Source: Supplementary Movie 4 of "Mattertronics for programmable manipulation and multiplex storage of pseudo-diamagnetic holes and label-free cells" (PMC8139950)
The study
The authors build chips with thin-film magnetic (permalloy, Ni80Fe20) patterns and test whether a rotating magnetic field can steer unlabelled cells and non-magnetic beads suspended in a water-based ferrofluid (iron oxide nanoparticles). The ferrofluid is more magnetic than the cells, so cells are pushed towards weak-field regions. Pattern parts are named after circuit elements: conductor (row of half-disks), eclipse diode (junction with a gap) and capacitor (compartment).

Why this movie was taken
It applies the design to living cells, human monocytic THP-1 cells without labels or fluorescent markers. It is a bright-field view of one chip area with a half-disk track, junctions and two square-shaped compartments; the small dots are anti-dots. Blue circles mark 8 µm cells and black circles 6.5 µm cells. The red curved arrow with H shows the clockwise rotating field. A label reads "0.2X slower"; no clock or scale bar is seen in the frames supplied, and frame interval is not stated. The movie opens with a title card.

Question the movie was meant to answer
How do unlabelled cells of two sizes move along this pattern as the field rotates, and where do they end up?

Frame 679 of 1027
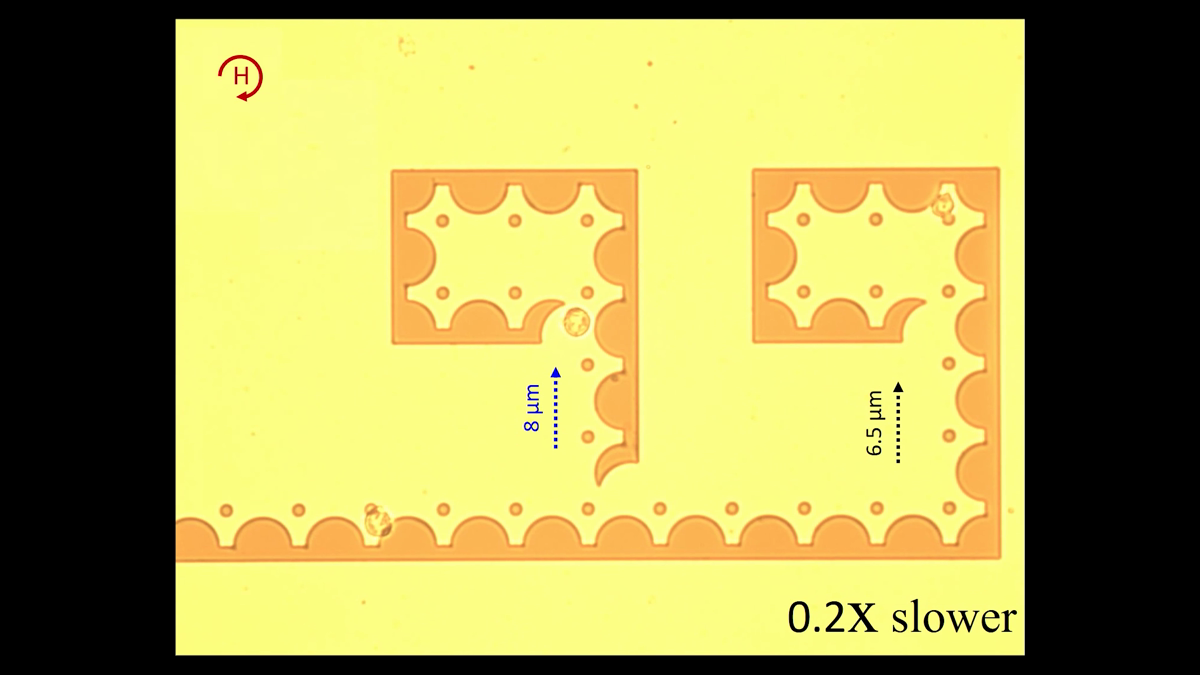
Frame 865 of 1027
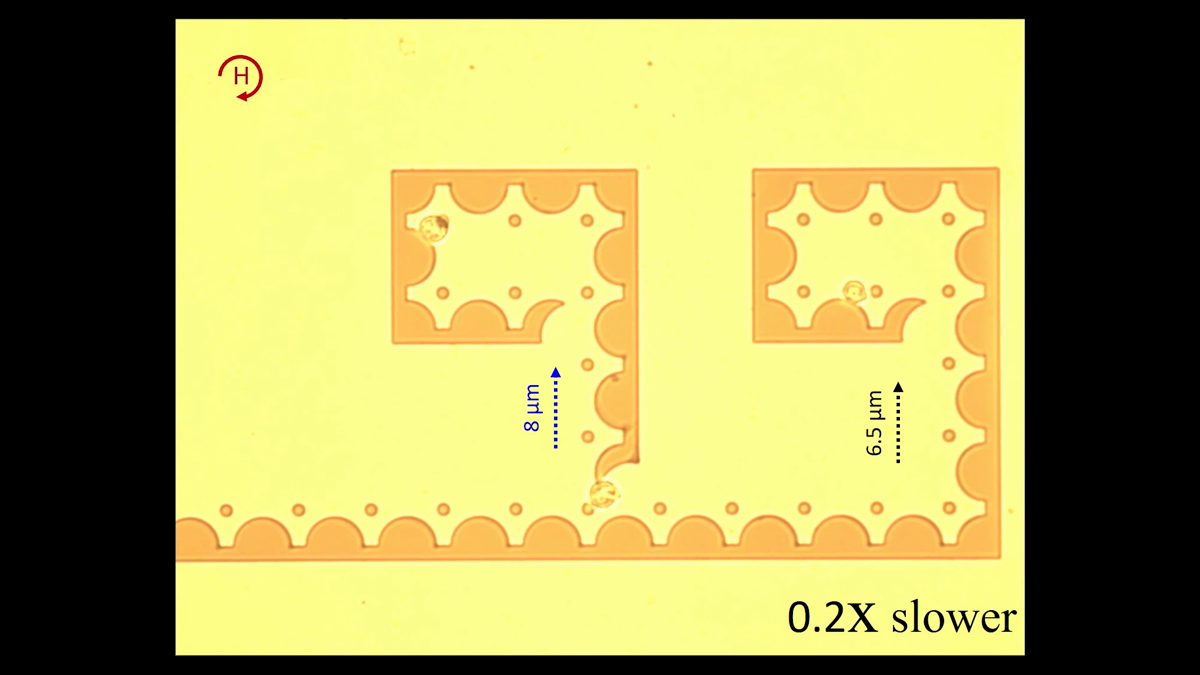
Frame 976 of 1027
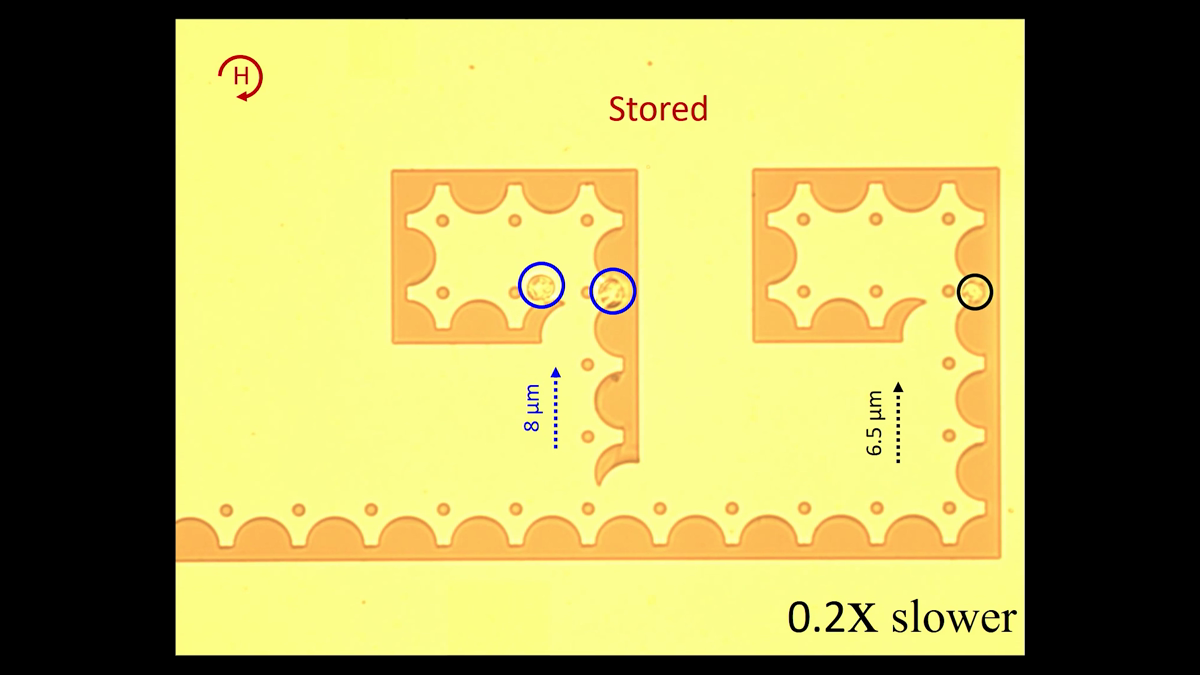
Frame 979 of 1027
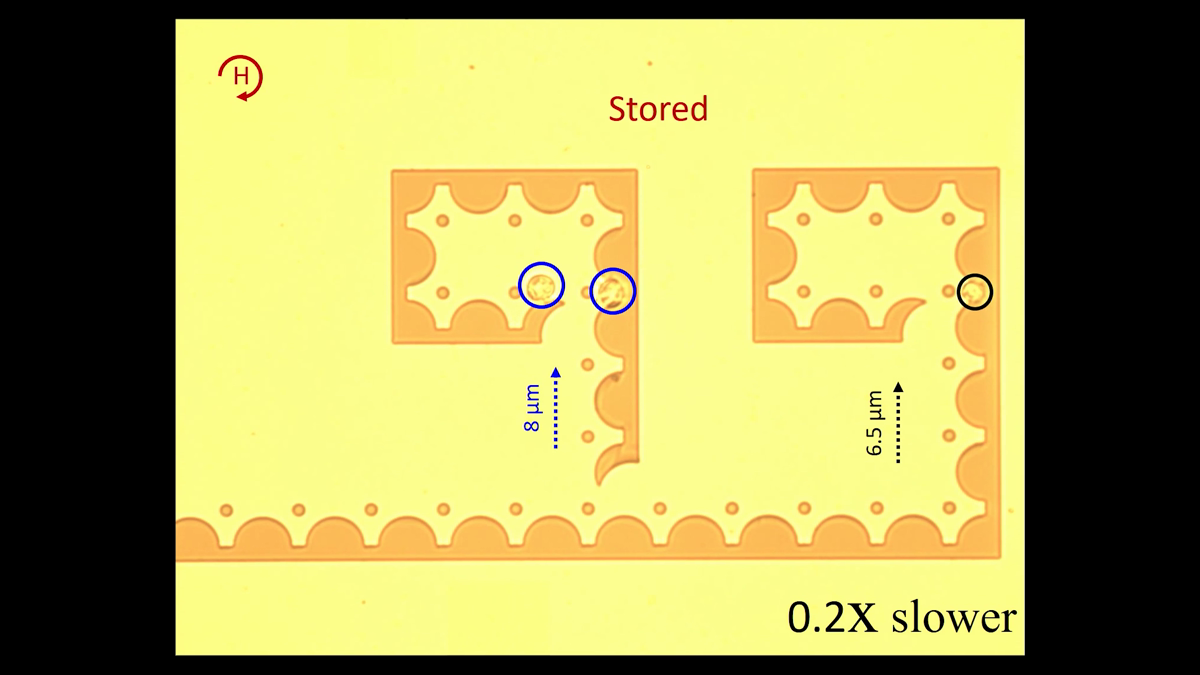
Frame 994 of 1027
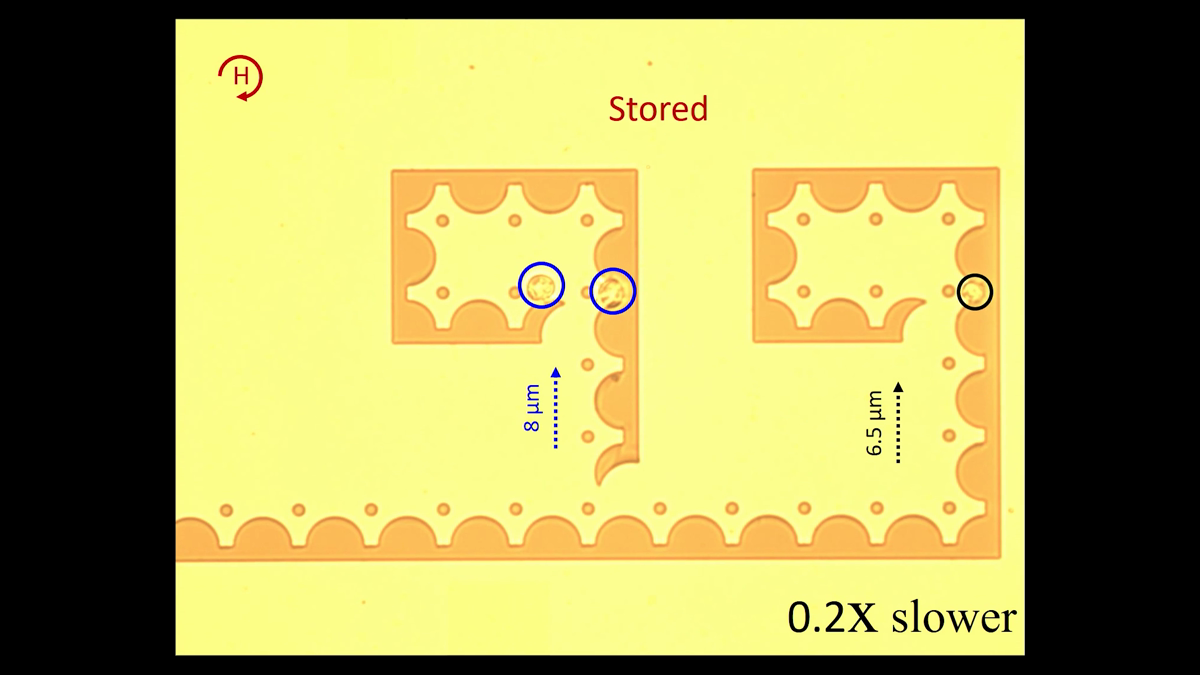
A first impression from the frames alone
The smaller cell loses one whole field step at the storage doorway, so its lap takes about nine steps and the larger cell's about eight. Seen: the first 8 µm cell is on the tip's point at 664, in the doorway at 679-681, back in the corner gap by about 697 and past the next crown at 710. The 6.5 µm cell is on its tip's point at 908, in the doorway at 937, still there at 965 and in the corner gap only at 976. The two tip passages are about six steps of 41 frames apart, so they share the same phase, yet the smaller cell recovers one step later. Lap times agree: tip to tip for the 8 µm cell is 652 to 976 (about 324 frames, near 8 steps), while corner gap to corner gap for the 6.5 µm cell is about 611 to 976 (about 365 frames, near 9 steps). On the rest of the lap the two cells keep matched timing. Inference: the tip-to-wall handover is the weak link of storage, and a small cell, with less magnetic force relative to drag or a tighter reach, misses the first handover and waits for the next half-turn of the field. The 8 µm cells are the ones selected at the branch tip, so size could affect both gap crossings. With one exit per size, chance is equally possible.

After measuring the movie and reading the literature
Smaller cell missed one beat at storage doorway
In one movie of living cells steered by a rotating magnetic field, the only smaller cell seen missed its one doorway jump and was caught about one field step later, but one larger cell also missed a jump at another gap, so size is not shown to be the cause.

What cannot be tested comes first. To say that size causes the delay needs many exits per size; this movie has one each, and no other movie opened has this compartment. The one within-size check went against size.

The chip moves cells by letting a weak-field spot travel along half-disk edges as the field turns. Storage depends on a cell that has circled the compartment jumping from a crescent tip back to the wall opposite, rather than leaving by the doorway.

The reported delay is real. A small picture shake recurs every 41 frames and provides a clock independent of the cells. Motion is unbroken from frame 611 to 976. On that clock the first larger cell and the smaller cell follow nearly the same path to the tip, within 13 px, then separate. The larger cell meets the wall disk and reaches the corner gap 26 frames after the shake. The smaller one slides round the hollow side of the tip, meets the wall disk at about 947, and reaches the corner gap at 60 frames. The difference is 34 frames, nearest to one step; laps are about 8.0 and 8.9 steps. The doorway outlines match. One correction: by 965 the small cell is already climbing the wall disk.

Counting both tip gaps, 2 of 4 first tries missed: 1 of 1 by the smaller cell and 1 of 3 by larger cells. The second larger cell turned back at the branch tip (825-837) and crossed one step later (867-873), where the first had crossed at once. That is a different handover, but it shows that losing a step is not peculiar to the small cell, which also carries a pointed bleb.

Size remains possible, about 30%. The doorway jump is, by orientation, the mirror image of the paper's Mode 3 (inference), and Fig. 6h shows Mode 3 failing at smaller gaps for smaller beads. A related device switches only at gap-to-bead ratios of 0.8-1.4; here the ratios are about 1.3 and 1.5 (computed), in another geometry. Against this, the bead curves scaled to this chip predict both sizes crossing.

In the passages read, the paper describes storage as permanent and reports no miss or retry; Fig. 7b gives stills only. Movie 3 contains one Mode 3 crossing, successful at once. Movies 5 and 6 could not test the point.

Conclusion: one missed handover with recapture about one step later is seen; its cause is not established. It is a new instance of known gap-switching behaviour, of modest engineering interest.

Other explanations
1. Chance or cell-to-cell variation (shape, height above chip, surface bleb, sticking): about 55%. For: at the branch gap one of two 8 um cells lost a step and the other did not; the 6.5 um cell carries a pointed bleb. Against: the branch is a different handover (Mode 2), so it does not test the doorway directly.
2. Difference between the two doorways: about 5%. For: different compartments. Against: edges agree within about 2 px. Film thickness and local field are not visible.
3. Interaction with another cell: about 5%. For: other cells were on the chip. Against: no other cell was visible in the far compartment.
4. Playback pause, splice or speed change: under 3%. Against: the 41-frame shake runs unbroken and the other cells keep stepping through 915-976.
5. Drag-limited slip of the small cell everywhere: under 5%. Against: its track gaps come about every 41 frames (170, 208, 251, then 340, 382, 422), so it was phase-locked away from the doorway.

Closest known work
Nearest: PMC8139950 (source, opened): same device; size- and gap-dependent Mode 3 efficiency for beads. Differs: percentages for beads at a junction, no step-delay or retry in the passages read. Next: PMC8224445 (opened, passages): 2021 permalloy decoupler; a bead crosses or stays depending on gap-to-bead ratio (switching only at 0.8-1.4), and detached beads leave at intervals of 1/2f and 1/f. Same: size-to-gap rule and half-cycle delays. Differs: mainly magnetic beads (plus a polymer-bead test in negative pattern), opposing waves, no storage doorway. PMC7935980 (opened, passages): size-dependent critical frequency and slipping of magnetic beads on micromagnet arrays. Same: losing steps to a rotating field. Differs: drag-limited slip on a uniform array. What is left as new: one living cell missing a storage handover and being recaptured about one step later.

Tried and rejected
Whole-picture registration under-read the shake because fixed overlays dominated; repeated on an overlay-free strip. First linking of the 6.5 um cell jumped to the 8 um cell near frame 157; relinked with a region limit. A playback pause, unequal doorways and general lagging of the small cell were tested and not supported. Five searches found no report of a missed handover at a storage doorway, and a sixth was on ferrofluid cell work; search matches titles and abstracts only.
Measurements against the size reading: second 8 um cell loses a step; Movie 3 bead crosses at once; bead curves scaled to this chip predict crossing. Against an exact whole step: 34 frames, not 41, though the laps differ by 0.9 step.

